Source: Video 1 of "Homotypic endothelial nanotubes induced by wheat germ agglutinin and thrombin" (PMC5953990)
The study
The authors culture human umbilical vein endothelial cells (HUVECs) and study tunneling nanotubes (TNTs), thin extensions that connect remote cells and hover above the substrate. They test what triggers them and what they might carry.

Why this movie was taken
It is part of the live calcium imaging. HUVECs are loaded with the calcium dye Fluo-4 (greyscale, brighter when intracellular calcium rises), and a cell is mechanically stimulated with a polished glass pipette, which is not obvious in the fluorescence images. Single panel, epifluorescence; the methods give one image every 2 s. The paper's matching figure identifies a TNT between two cells, taken here to be the thin strand between the upper and lower cells. Other cells in the field are not joined to them. No clock or scale bar is printed. The text does not say which frame is the moment of stimulation, or whether these cells received any treatment to induce TNTs.

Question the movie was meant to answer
After one cell is mechanically stimulated, does calcium change in the cells and the strand in the field, and if so where and when?

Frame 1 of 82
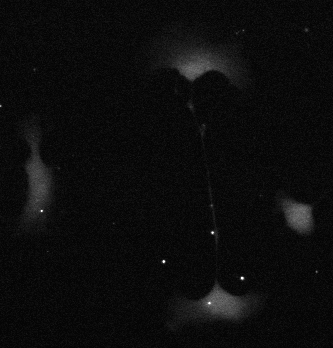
Four endothelial cells are at rest or close to it, and two of them, the upper and lower cells, appear to be linked by one long, thin strand, the presumed TNT. Endothelial cells keep cytosolic calcium near 100 nM by pumping it out and into the ER. From other work, poking such a cell can open stretch-activated channels or trigger IP3-driven release from the ER, and Fluo-4 brightens as calcium rises. The experiment asks whether such a rise stays in the poked cell or also appears in the strand and its partner. A signal could travel through the strand as calcium or IP3, perhaps renewed by release along the way, or outside the cells as released ATP. The unconnected cells on either side help separate these routes, since ATP could reach them too.

For now all four cell bodies show dim, broadly similar Fluo-4 signal, with no obvious calcium wave, though a single frame of a non-ratiometric dye also reflects cell thickness and loading. The lower cell tapers into the strand, which carries small swellings and holds little dye. Toward the upper cell the strand becomes faint and broken, possibly because it leaves the focal plane, so its continuity with that cell's cytoplasm is unproven here.

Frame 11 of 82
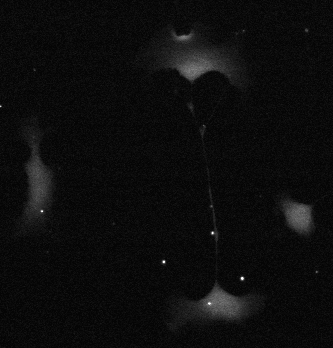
The upper cell is now probably being poked. At its far margin, on the side away from the strand, a faint patch brightens briefly at about 14 s and fades, perhaps a first light touch. In the last 2 s a sharp dark notch edged by a bright crescent appears at the same place, as if the pipette tip were pressing into the thin edge of the cell. Pressure there would stretch the membrane and cortex, which could open mechanosensitive channels. The bright rim could be a first, local calcium entry, but cytoplasm piled up by the tip, or light bent by the glass, would look the same.

No cell-wide calcium release has followed yet, although Fluo-4 in the upper cell body has edged up by roughly a fifth since about 16 s, which may be the start of its response. The lower cell is only a few percent brighter, and both unconnected cells hold their baseline. A very faint second branch now shows running from the swelling partway down the strand toward the upper cell, so the strand probably forks there. Parts of the strand look slightly brighter too, and a small focus shift as the cell is touched could explain both changes.

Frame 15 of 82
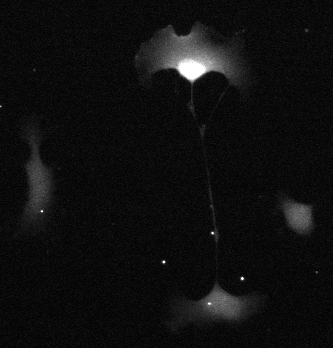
The upper cell now answers the poke with a calcium rise that spreads through most of the cell within about 8 s. Fluo-4 brightens first in the thin cytoplasm beside the notch, then in the thick cell body at the root of the strand, which climbs until it saturates. The lobe farthest from the notch has only begun to rise. That order supports local calcium entry at the pipette, through stretched channels or a small membrane tear, probably amplified by IP3-driven release from the ER. The body outshines the spread margin partly because it is thicker and holds more dye, so the calcium difference may be smaller than it looks.

In the last 2 to 4 s, both upper branches of the strand brighten from their cell ends and join the upper cell visibly, which supports the fork and suggests that calcium is entering them. The step is abrupt, however, so a slight refocusing as the cell is pressed, or glare on the nearer branch, could add to it. Below the fork the strand has not clearly changed, the lower cell is only a few percent brighter, and both unconnected cells remain at baseline, so neither the strand nor released ATP has yet produced a clear response there.

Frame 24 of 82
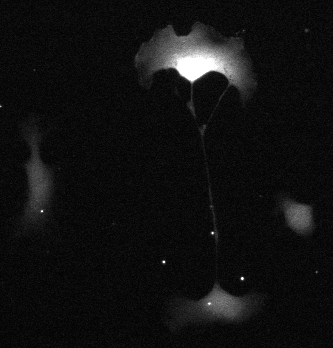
The upper cell's calcium rise now fills the whole cell and is held. Over the first 8 to 10 s, Fluo-4 spreads into the lobe farthest from the notch and the saturated zone widens around the cell body, then most of the cell nearly levels off. This early plateau suggests that calcium supply is balancing the pumps, through continued leak at the pipette or store-operated channels opened as the ER empties, although saturation hides any peak or early decline in the body.

The far branch of the strand brightens gradually as its lobe fills. The swelling on the near branch gains about 60% and the fork swelling about 40%. Because the far branch roots away from the saturated body, glare explains it poorly, so calcium has probably entered the strand's upper end. Below the fork the strand is not clearly brighter. Buffered calcium diffuses slowly, so such a lag would not rule out transfer.

The lower cell creeps up by several percent, while the unconnected cells gain only about 2 to 3%. That small difference could be a first trickle of signal, or a slow focus change, and it is not yet a clear response. There is still no sign of an ATP response.

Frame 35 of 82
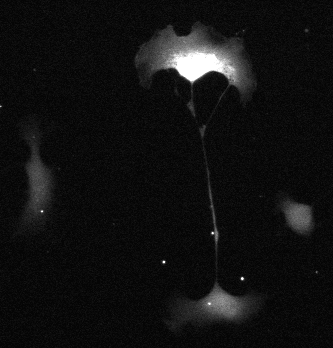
Calcium now rises in the strand itself, about 30 s after the upper cell began to respond. Fluo-4 brightens first around the swelling in the strand's lower half, about 6 to 8 s into this interval, and there it more than doubles. Over the next several seconds the rise spreads both ways, a short distance toward the lower cell and much farther back toward the fork, as a front moving toward the poked cell. The segment nearest the fork is only starting to brighten at the end.

Simple diffusion of calcium from the upper cell should raise the segment nearest the fork first. IP3 or a little calcium may instead have travelled ahead and triggered release from ER in the strand, or channels there may have let calcium in; a trigger arriving from the lower cell's side is also possible. Thickness or focus could favour seeing a small rise at the swelling, but they would not make a front travel.

The lower cell begins to rise at almost the same moment as the swelling, so the strand does not clearly lead it. Fluo-4 climbs by about a fifth to a quarter in its body and lobes, while both unconnected cells gain only 2 to 4%, which argues against a strong, widespread ATP response.

The upper cell's saturated zone still creeps toward the far branch, so its plateau is not quite flat; small dark spots there are probably dye-excluding vesicles.

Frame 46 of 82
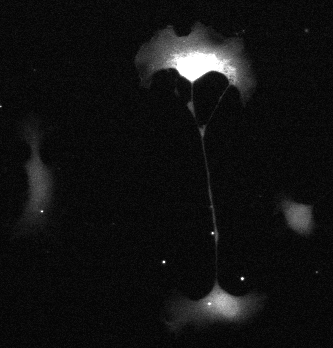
The calcium front in the strand now reaches the fork, while the lower cell's own rise becomes plain. In the strand, Fluo-4 in the lower half peaks at the start of this interval and then falls, as the segment below the fork and the fork swelling brighten in turn. The fork reaches half of its rise about 18 s after the lower swelling did and peaks near 88 s, and the swelling on the near branch is still climbing. The rise therefore travels through more than half of the strand toward the poked cell. Falling calcium behind an advancing front suggests local release or entry relayed along the tube and then pumped away, rather than calcium simply flowing down from the upper cell; a slower signal such as IP3 could still have come from there first.

The lower cell climbs steadily throughout, to about 1.7 times its resting signal, with the body and both lobes rising together. No front crosses it and the root of the strand does not rise first, so the entry point is unresolved. The slow climb suggests a trickle of calcium or IP3 with modest amplification so far, rather than full ER release.

The unconnected cells gain at most another 1 to 2%, which makes a focus shift an unlikely cause and weakens, without excluding, an ATP route. The upper cell holds its plateau, so a calcium source persists.

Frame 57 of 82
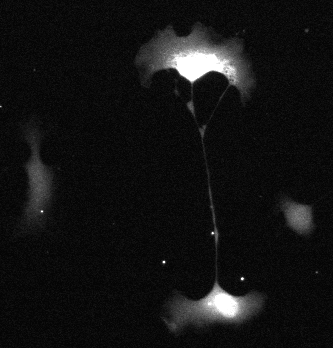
The lower cell's slow calcium rise now becomes a full, cell-wide response. Fluo-4 climbs slowly for the first 4 to 6 s, then faster, until the thickest part of the central body saturates, about 90 s after the upper cell first responded. Both spread lobes brighten too, to about three times their resting level, so calcium is up throughout the cell. The brightest part is a fairly sharp oval, probably the nucleus and the thick cytoplasm around it, where more dye lies in the light path.

The acceleration suggests that a slow trickle has crossed a threshold. IP3 receptors are themselves sensitised by modest calcium, so a little calcium or IP3 arriving through the TNT could trigger the cell's own ER release.

The strand's lower half, which had been dimming, brightens a second time along with the lower cell. The increase is about a quarter at the swelling, is strongest toward the lower cell and disappears before the fork. Calcium may be spilling back from the partner into its end of the tube, or the same trigger may act on both. Nearer the fork the strand stays level or dims, and the swelling on the near branch levels off at a high signal.

The unconnected cells creep up by only about 5%, with no abrupt step, making a focus shift an unlikely cause of the partner's response and weakening the ATP route. HUVECs carry P2Y receptors that respond to nucleotides (PMC7827192), but these cells were not tested. The upper cell largely holds its plateau.

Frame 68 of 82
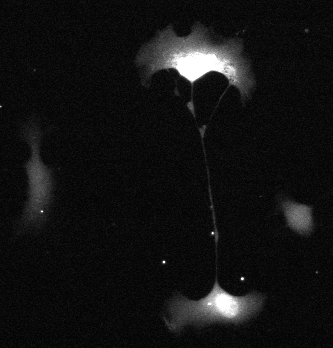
The lower cell's calcium response now peaks and begins to reverse. Fluo-4 in the central body and lobes brightens a little more over the first 4 to 6 s. The saturated oval then shrinks slowly and the lobes dim by about a tenth, though the cell remains near three times its resting level. This turnover suggests that release from a finite ER store is slowing, as the store empties and high calcium inhibits IP3 receptors, while pumps in the ER and plasma membrane regain ground. The slow fall leaves room for some continued supply, through the strand or store-operated channels.

The second brightening of the strand's lower half fades over the same seconds, slightly ahead of its partner, and does not travel on to the fork as the earlier rise did. A thin tube has much membrane per volume, so its pumps could clear calcium quickly. The far branch and the swelling on the near branch stay nearly level, beside an upper cell that remains high, with perhaps a slight decline masked by saturation. The unconnected cells also stay nearly level, so bleaching probably explains little of the lower cell's decline.

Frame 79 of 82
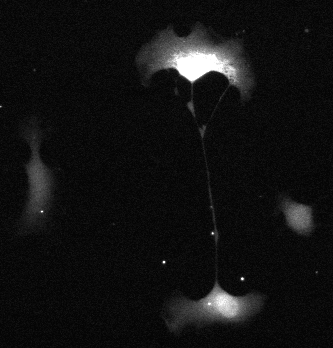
The lower cell keeps recovering slowly from its calcium response, while the poked upper cell does not. Fluo-4 in the lower cell's central body falls steadily over about 20 s, and the lobes dim with it. Calcium is therefore being cleared throughout the cell, probably by ER and plasma-membrane pumps as release subsides. Recovery is far from complete: the cell still shines at well over twice its resting level, and no second rise appears.

The upper cell stays saturated around its body and only slightly dimmer at its margin, which suggests continued entry, perhaps through a poke-damaged membrane. The partner declines even though that source persists, so whatever still crosses the TNT cannot hold its calcium at the peak. This favours a brief trigger amplified by the lower cell's own stores over bulk calcium flow. The strand is slightly dimmer, and no further rise travels along it.

The unconnected cells remain level, only about 12 to 15% above where they began after a slow creep, with no response like the lower cell's. That contrast supports TNT transfer, but without cutting the strand or blocking ATP receptors it remains correlation.

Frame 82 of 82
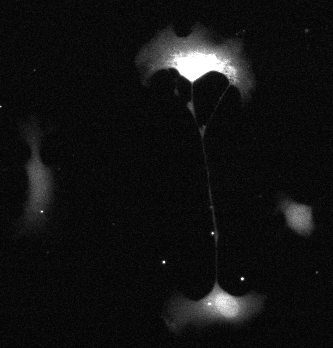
The connected pair changes little over these last 6 s. The lower cell is still clearing calcium at most slowly: Fluo-4 falls by little more than the frame-to-frame flicker and remains above twice its resting level, so full recovery is not recorded. The strand holds steady, and the upper cell remains saturated around its body more than two minutes after it first responded, so its pumps have not visibly overcome the calcium source.

The smaller of the two unconnected cells, however, brightens by about a tenth, the fastest change it has shown, and the other by a few percent. This could be the start of a late calcium response, spontaneous or to something released into the medium, but a slight focus change is also possible, and the recording ends before it can be told.

Over the whole movie, the upper cell rose within seconds. About 30 s later the strand's lower half and the lower cell began to rise almost together; the strand's rise ran back to the fork, and the lower cell's slow climb accelerated after more than a minute and then partly reversed. Up to this point the unconnected cells had only crept up. That pattern favours a small signal crossing the presumed TNT and being amplified in the strand and by the partner's ER. Whether calcium or IP3 carried it, and whether the strand was required, cannot be decided from this single recording.

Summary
Endothelial cells keep cytosolic calcium low with pumps, and Fluo-4 brightens when channels or ER stores raise it. At one image per 2 s, all four cells were near rest at 0 s. At about 20 s a notch, probably the pipette, appeared at the upper cell's margin. By 28 s calcium had risen through most of that cell, beginning beside the notch. Its body stayed saturated to 162 s, suggesting continued entry, perhaps through damaged membrane.

The strand, forked at its upper end, brightened at its lower swelling from about 54 s. This rise spread back through more than half of the strand and peaked at the fork near 88 s. The lower cell began a slow rise at almost the same time as the swelling, accelerated from about 95 s into a cell-wide response of about three times rest, peaked at 114 to 118 s and was partly reversed by 162 s. The strand's lower half brightened a second time with that peak. Both unconnected cells crept up by about 12 to 15%, and the smaller one gained about a tenth more in the last 6 s. A small signal probably crossed the strand and triggered release in the tube and from the partner's own ER, which pumps then began to clear.

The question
Calcium does change in the stimulated cell first, and about 30 s later in the strand's lower half and the connected cell, which start almost together. Frames 11 to 20 show the upper cell's rise, frames 28 to 46 the strand's, and frames 28 to 60 the lower cell's, with partial recovery by frame 82. The unconnected cells show no comparable change, apart from a small late brightening of unknown cause. The movie answers where and when clearly for the cell bodies, and shows a travelling rise in the strand that runs toward the poked cell rather than away from it. It does not prove transfer through the strand. HUVECs carry P2Y nucleotide receptors (PMC7827192), the strand was not cut, and in another of the paper's recordings a rounded cell with no visible link also brightened after stimulation. The stimulation moment is inferred from the notch, though the paper's other two recordings show the pipette beside the cell that responds first.

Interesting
First, the strand's rise began at its lower swelling and moved back to the fork in about 18 s, dimming behind itself. ER in the strand may release calcium locally and relay it, or channels there may admit it; active calcium signals inside nanotubes have been reported in other cells (Smith et al., cited in PMC5651011). Confidence is moderate to high for the direction and low for the cause. An ER marker, IP3-receptor block and calcium-free medium would test it.

Second, the lower cell's slow rise accelerated and then reversed while the upper cell stayed high. This suggests threshold-triggered store release. The second brightening of the strand's lower half at that time suggests that signal can also pass back from the partner. Confidence is moderate; the time course is clear, the mechanism is not. Emptying stores with thapsigargin beforehand, or uncaging IP3 or calcium in one cell, would test it.

Third, neither connected cell visibly contracted despite raised calcium, and the fork and swellings stayed in place. The straight strand and the cells' pointed roots suggest steady tension, with firm adhesions perhaps resisting any added pull. Confidence is moderate for the stability and low for the cause. Traction-force imaging, laser cutting and myosin inhibition would test it.

